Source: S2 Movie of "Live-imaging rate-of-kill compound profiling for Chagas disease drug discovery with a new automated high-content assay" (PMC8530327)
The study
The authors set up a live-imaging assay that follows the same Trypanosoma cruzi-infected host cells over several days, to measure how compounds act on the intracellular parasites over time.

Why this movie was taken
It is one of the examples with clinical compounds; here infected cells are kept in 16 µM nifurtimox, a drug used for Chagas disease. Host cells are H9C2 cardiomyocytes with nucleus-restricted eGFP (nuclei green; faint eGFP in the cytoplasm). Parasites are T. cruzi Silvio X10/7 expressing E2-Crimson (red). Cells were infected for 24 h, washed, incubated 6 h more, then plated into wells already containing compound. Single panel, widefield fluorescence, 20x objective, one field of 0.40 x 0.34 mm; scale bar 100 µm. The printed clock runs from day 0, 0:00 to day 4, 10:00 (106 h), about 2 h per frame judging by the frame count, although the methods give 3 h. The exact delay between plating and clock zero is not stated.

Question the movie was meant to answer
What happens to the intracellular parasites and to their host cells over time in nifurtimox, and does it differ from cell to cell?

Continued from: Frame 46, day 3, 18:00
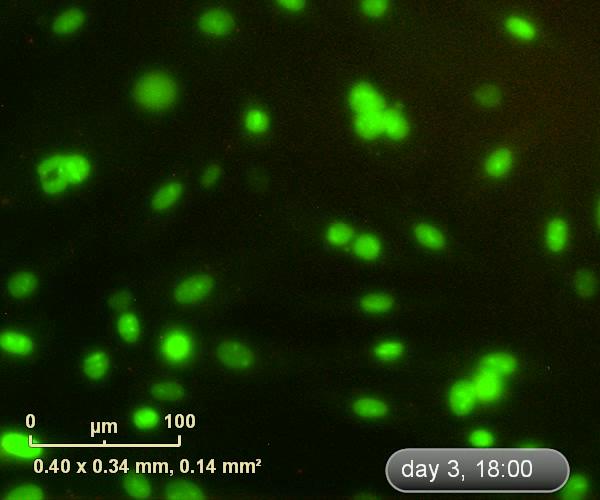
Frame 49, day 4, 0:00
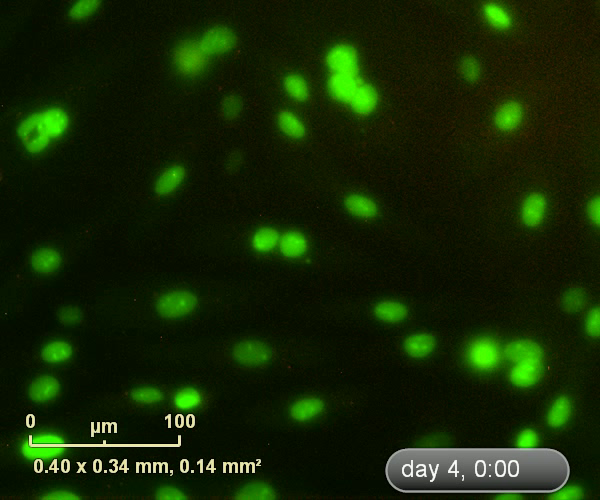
Rounded host cells are failing to divide, and one is probably lost, while the rest of the layer keeps migrating and no parasites regrow. The left-hand rounded cell is still a bright sphere at 20:00 but absent by 22:00 with no daughter nuclei nearby, so detachment is likelier than mitosis. The upper-left sphere has shifted about 30 µm and dimmed over six hours, also without daughters, favouring stress or loose attachment. The lower-right trio comes apart: its neighbours' nuclei slide past and overlap each other, leaving the hazy cell alone and still undivided. Nifurtimox, earlier infection or crowding could each contribute to these failures.

Two close nuclei above centre mimic a division, but one arrived from the top edge, travelling about 45 µm in two hours. The pair formed by the division at 12:00 on day 3 moves about 50 µm together with its micronucleus-like body alongside, which supports one binucleate cell. The top trio also stays together, supporting shared cytoplasm there.

Only very sparse, faint E2-Crimson specks remain. One point that never moves is a camera defect, so it says nothing about residue.

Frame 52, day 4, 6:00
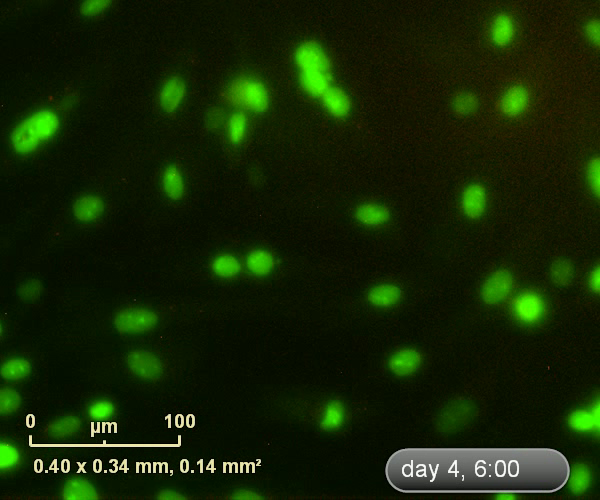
The host cells keep crawling and sorting while rounded cells still produce no daughters, and the parasites show no regrowth by day 4, 6:00. The lower-right sphere shifts beneath a neighbour's nucleus and then parts from it, still bright and single about 12 h after rounding, so arrest in mitosis or stressed, loose attachment is likelier than normal division. The dim upper-left sphere is displaced about 45 µm by 4:00 and passes from one neighbour to another, probably a dying cell or remnant carried by the layer.

A very bright eGFP mass enters near the lower right edge at 2:00, becomes larger and lobed at 4:00, and leaves smaller bodies in view at 6:00. Division or a passing clump of cells would both fit.

The top trio stretches into a chain but remains together, and the paired nuclei from the day 3 division travel about 25 µm together, no longer touching but only about 23 µm apart. Both fit shared cytoplasm. Almost no E2-Crimson is left near any nucleus, so nearly all surviving hosts in view look parasite-free.

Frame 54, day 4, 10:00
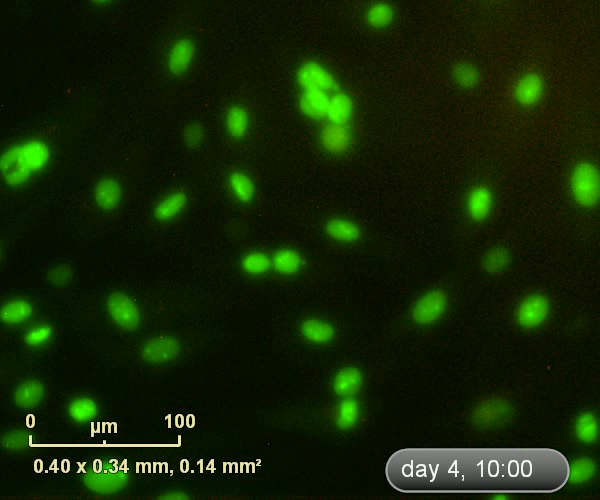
By the end of the recording the host layer has outlasted the visible infection: cells still crawl as nifurtimox exposure passes 100 h, and no amastigote cluster has returned. In the untreated field, cells by now have filled with parasites and many loose parasites litter the field, so the absence of growth here is a drug effect. Loss was uneven: the field fell to about half its E2-Crimson by 18 h and a tenth by day 1, 8:00, yet a few cells kept dots into day 3. Some infected hosts also left or detached, so not all loss was parasite killing. Without drug washout, rare dormant or dim survivors cannot be excluded.

The lower-right sphere moves about 70 µm by 8:00, then is gone, with no evident daughters. The two nuclei now close together nearby came from separate cells. Loose attachment and detachment are therefore likelier than mitotic arrest, although the clock could hide it. Near the top trio, a hazy body with faint E2-Crimson drifts about 70 µm, probably a dying cell or remnant.

The paired nuclei from the day 3 division, with their micronucleus-like body, still travel together, supporting lasting binucleation. The trio does too, although one of its nuclei first appeared apart from the others, so adhesion is not excluded.

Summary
*T. cruzi* amastigotes normally multiply free in the host cytoplasm. Nifurtimox is activated by parasite nitroreductases [PMC12005674], so it should damage parasites more than hosts. At day 0, 0:00 most H9C2 cells had E2-Crimson nearby, from a few dots to a dozen or more. For about 8 h the hosts spread and migrated, repacking amastigotes at a nearly constant load. E2-Crimson area then fell to about 60% by 12:00, half by 18:00, a quarter by 22:00 and a tenth by day 1, 8:00, often beside smooth, intact nuclei, as expected if damaged parasites break down inside surviving cells. By day 2, 4:00 most hosts looked parasite-free. A few dots rode with moving cells into day 3 without multiplying, and no cluster had regrown by day 4, 10:00. Hosts kept crawling and several probably divided, notably on day 3 at 6:00 and 12:00. At least two ended with paired nuclei, and some rounded cells vanished without daughters, probably by detaching.

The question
The movie largely answers it. In the study's untreated movie, E2-Crimson area doubled by 12:00 and rose about sevenfold by day 2, so nifurtimox first prevents growth and then clears parasites over the first day and a half (day 0, 12:00 to day 1, 14:00). The 50 µM benznidazole movie declines similarly, somewhat faster. Most hosts persist; nuclei in view drift from about 45 to 37, which migration out of one field could explain. Timing differs between cells: right of centre, cells with a dozen or so dots lost most of them by day 0, 22:00, whereas the large speckled nucleus kept a clump past day 2 and the upper-right cell a dot into day 3. Large clusters as a class shrank early, but some heavily infected cells left view or probably detached, so dependence on load is uncertain. Without a viability marker or washout, late arrest, death and dormancy cannot be separated.

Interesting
The upper-right cell kept two E2-Crimson dots through day 1, one from day 2, 12:00, and carried it to about day 3, 10:00 without increase. It could be a non-dividing survivor: dormant amastigotes survive long benznidazole exposure [PMC5906098], and survivors in mice mostly sit one or two per cell [PMC10681306]. It could equally be a dead parasite with stable fluorophore. Unsure; test with a viability reporter, killed parasites and washout.

Two separate hosts ended with paired nuclei and micronucleus-like bodies. One pair formed at day 2, 10:00 and left view by day 3, 12:00; the other came from a division at day 3, 12:00, whose nuclei moved apart, came back together by 16:00 and stayed paired to the end. Failed cytokinesis with chromosome missegregation could produce this. Clustered and lobed nuclei also occur in the untreated and benznidazole movies, so a nifurtimox cause is doubtful. Fairly sure of binucleation; test with membrane and histone markers in uninfected cells with and without drug.

A ring-shaped nucleus, with an E2-Crimson dot in its gap on day 0, probably reappears on day 3 and is still present at the end. A mitotic error or a parasite indenting the nucleus might explain it. Low confidence in cause; test with confocal lamin imaging and uninfected controls.

